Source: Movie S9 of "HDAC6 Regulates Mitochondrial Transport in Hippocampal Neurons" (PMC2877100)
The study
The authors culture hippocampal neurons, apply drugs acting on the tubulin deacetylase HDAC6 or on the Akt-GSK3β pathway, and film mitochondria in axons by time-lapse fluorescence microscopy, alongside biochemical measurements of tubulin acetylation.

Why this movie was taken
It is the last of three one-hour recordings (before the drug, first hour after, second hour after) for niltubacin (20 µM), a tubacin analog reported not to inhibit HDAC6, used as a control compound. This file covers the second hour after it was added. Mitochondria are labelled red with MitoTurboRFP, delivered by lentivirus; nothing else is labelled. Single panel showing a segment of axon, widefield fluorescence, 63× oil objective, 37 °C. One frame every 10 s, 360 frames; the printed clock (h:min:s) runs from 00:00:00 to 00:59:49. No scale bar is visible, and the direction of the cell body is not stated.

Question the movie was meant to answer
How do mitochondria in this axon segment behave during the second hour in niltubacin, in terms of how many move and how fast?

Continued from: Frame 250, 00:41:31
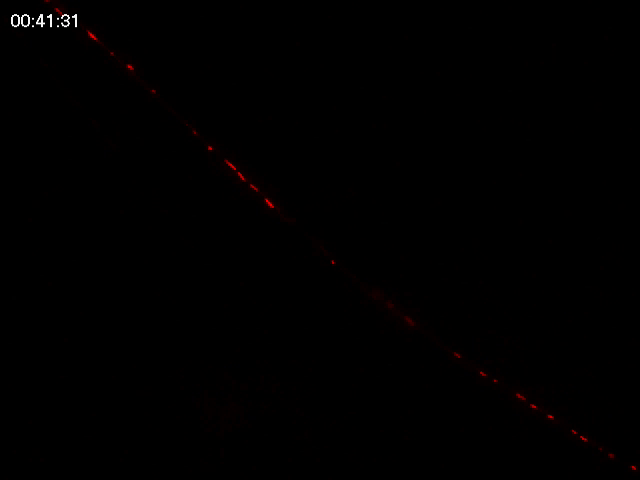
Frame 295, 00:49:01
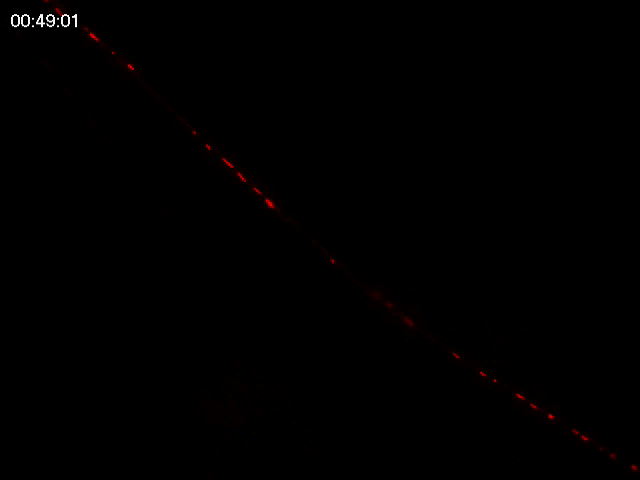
The small mitochondrion that separated from the outer piece kept running toward the sparser half and apparently left the imaged segment, so motors still carry cargo late in the second hour of niltubacin. It stalled for about half a minute against the short resident around 42:39, crossed it, and paused again beside the tiny one beyond before passing it at about 44:00, leaving both in place. It then went over the thick rod quickly, touching it at 44:19 and projecting beyond it by 44:49. The next resident outward brightened and lengthened at 45:31-46:09 and was back to normal by 46:31, so the runner had probably moved out of view. Parked organelles slowed it for tens of seconds but did not hold it, which resembles zebrafish axons, where mitochondria pause more often near a stationary one (PMC6579510).

The pieces of the former long thread drifted slowly apart: the outer one crept outward, while the inner one shifted toward the bright long rod, mostly after 46:31. Independent, opposite movement shows they are now separate organelles, but not whether fission or sliding of overlapping mitochondria separated them. Most other mitochondria remained parked.

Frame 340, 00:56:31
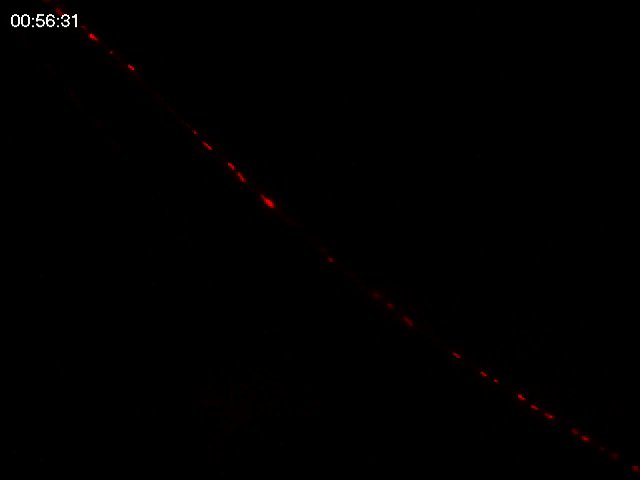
Mitochondria still shift in both directions along this axon near the end of the second hour in niltubacin. The inner piece of the former long thread kept sliding toward the closely spaced group, against the direction of the earlier long runs. It joined the bright long rod's near end by about 52:39-54:01, and the combined signal then shortened into one thick, bright organelle by 56:31. That shortening fits a mitochondrion sliding alongside its neighbour; fusion with compaction is also possible. Its pace over several minutes suggests weak or opposed motor pull, or drag.

Nearer the sparser half, a rod gave up its outer portion as a small mitochondrion that hopped the usual way: it stood free in the gap at 51:09-51:19, reached the small neighbour by 51:31, and lengthened that neighbour's far side by about 52:00, where it has paused. Fission followed by transport, or release of an overlapping organelle, would explain this.

Most others stayed parked. In the closely spaced group, the resident that had earlier taken up the faint mitochondrion lengthened toward the sparser half by 56:31, possibly as that small organelle began to slide out again.

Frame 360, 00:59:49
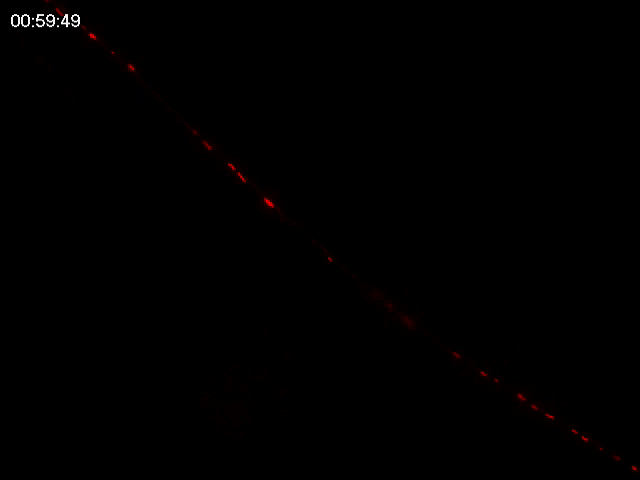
The axon ends the recording in a quiet spell: no mitochondrion that can be followed made a run from 56:31 to 59:49. The inner piece of the former long thread has not re-emerged from the bright rod; the last of it drew in by about 58:10, and their combined signal then stayed compact. That fits a longer dwell than most earlier ones, or fusion, which this single matrix marker cannot show. The pair of mitochondria just outward of the rod also kept its narrow gap. The dimming and spreading of the mid-axon mitochondria at 59:49 is a focus change, not loss of organelles or of marker.

Over the hour, only a few mitochondria made long runs, all toward the sparser half, broken by pauses of seconds to many minutes; a few others made single short hops the same way, and most stayed anchored. Motors therefore remain usable in niltubacin, but whether the moving number or speed changed requires comparison with the two earlier recordings.

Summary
This axon keeps most of its roughly twenty mitochondria parked, while motors carry a few along microtubules. One mitochondrion, already travelling when the recording began, and a second that entered at about 04:18 ran toward the sparser half, alternating quick hops with pauses. They overlapped parked mitochondria and usually left them in place, which favours passing over lasting fusion. The first crossed the last residents and apparently left the field between 22:38 and 23:00. The second passed the mid-axon residents by 21:48, slid along the long rod to its bead by 27:00, and by 32:30 was probably part of a thread merged with the middle rod.

Later, the outermost rod separated into two, and a small mitochondrion from its outer piece ran the same way from about 40:00, apparently leaving the field by 46:31. Small mitochondria also made single hops this way at 11:20-11:30, 20:08-20:18 and 51:09-51:31. From 46:31 to about 58:10, a piece of the merged thread crept the opposite way and joined the long rod. No run was seen after 56:31. Anchoring, probably including syntaphilin, and intermittent motor engagement would explain this pattern.

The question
The movie answers partly. Three mitochondria made long runs, all toward the sparser half; at least two others made short hops the same way, and a few shifted slowly, some in reverse. Most stayed parked: the closely spaced group keeps nearly the same layout at 16:00, 32:30 and 59:49. Runs are clearest at 00:00-03:30, 12:38-14:00, 20:38-21:48 and 40:01-44:49. Speed varied from fast hops within one or two frames to creeping or halts lasting minutes; without a scale bar it cannot be given in µm/s here. The recordings before the drug and in its first hour show what appears to be the same axon, with one long run each in the same direction and at broadly similar overall pace; the first-hour run is this movie's first runner, which entered about eight minutes before that hour ended. Traffic therefore did not fade in the second hour on this axon, but a few runs cannot establish a drug effect or its absence; more axons are needed.

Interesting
1. Passage past parked mitochondria took from about 20 seconds to several minutes, and one runner also halted in open axon (10:18-12:38). In zebrafish axons, mitochondria pause more often near a stationary one (PMC6579510), so neighbours may add to, but do not alone set, dwell time here. The variability is clear; the role of tethers or motor state is a guess. Imaging Ca²⁺ and syntaphilin alongside mitochondria, or removing syntaphilin, would test it.

2. The outermost rod separated (30:08), and part of its outer piece later ran away (40:01 onward); small mitochondria also left residents at 11:20-11:30 and 51:09. Fission may free a small, transportable mitochondrion from an anchored one; in fly axons, most observed fusion and fission events were between stationary and moving mitochondria (PMC4705540). Separation is clear, but sliding apart of overlapping organelles fits equally well. Imaging Drp1 with photoactivated matrix marker, and inhibiting Drp1, would distinguish these.

3. All three long runs and the short fast hops went one way, as did the long run before the drug, while only slow creep went the other way. One motor may dominate fast transport here, but the events are few and from one axon. A cell-body or axon-initial-segment marker, many axons, and acute kinesin-1 or dynein inhibition would test it.

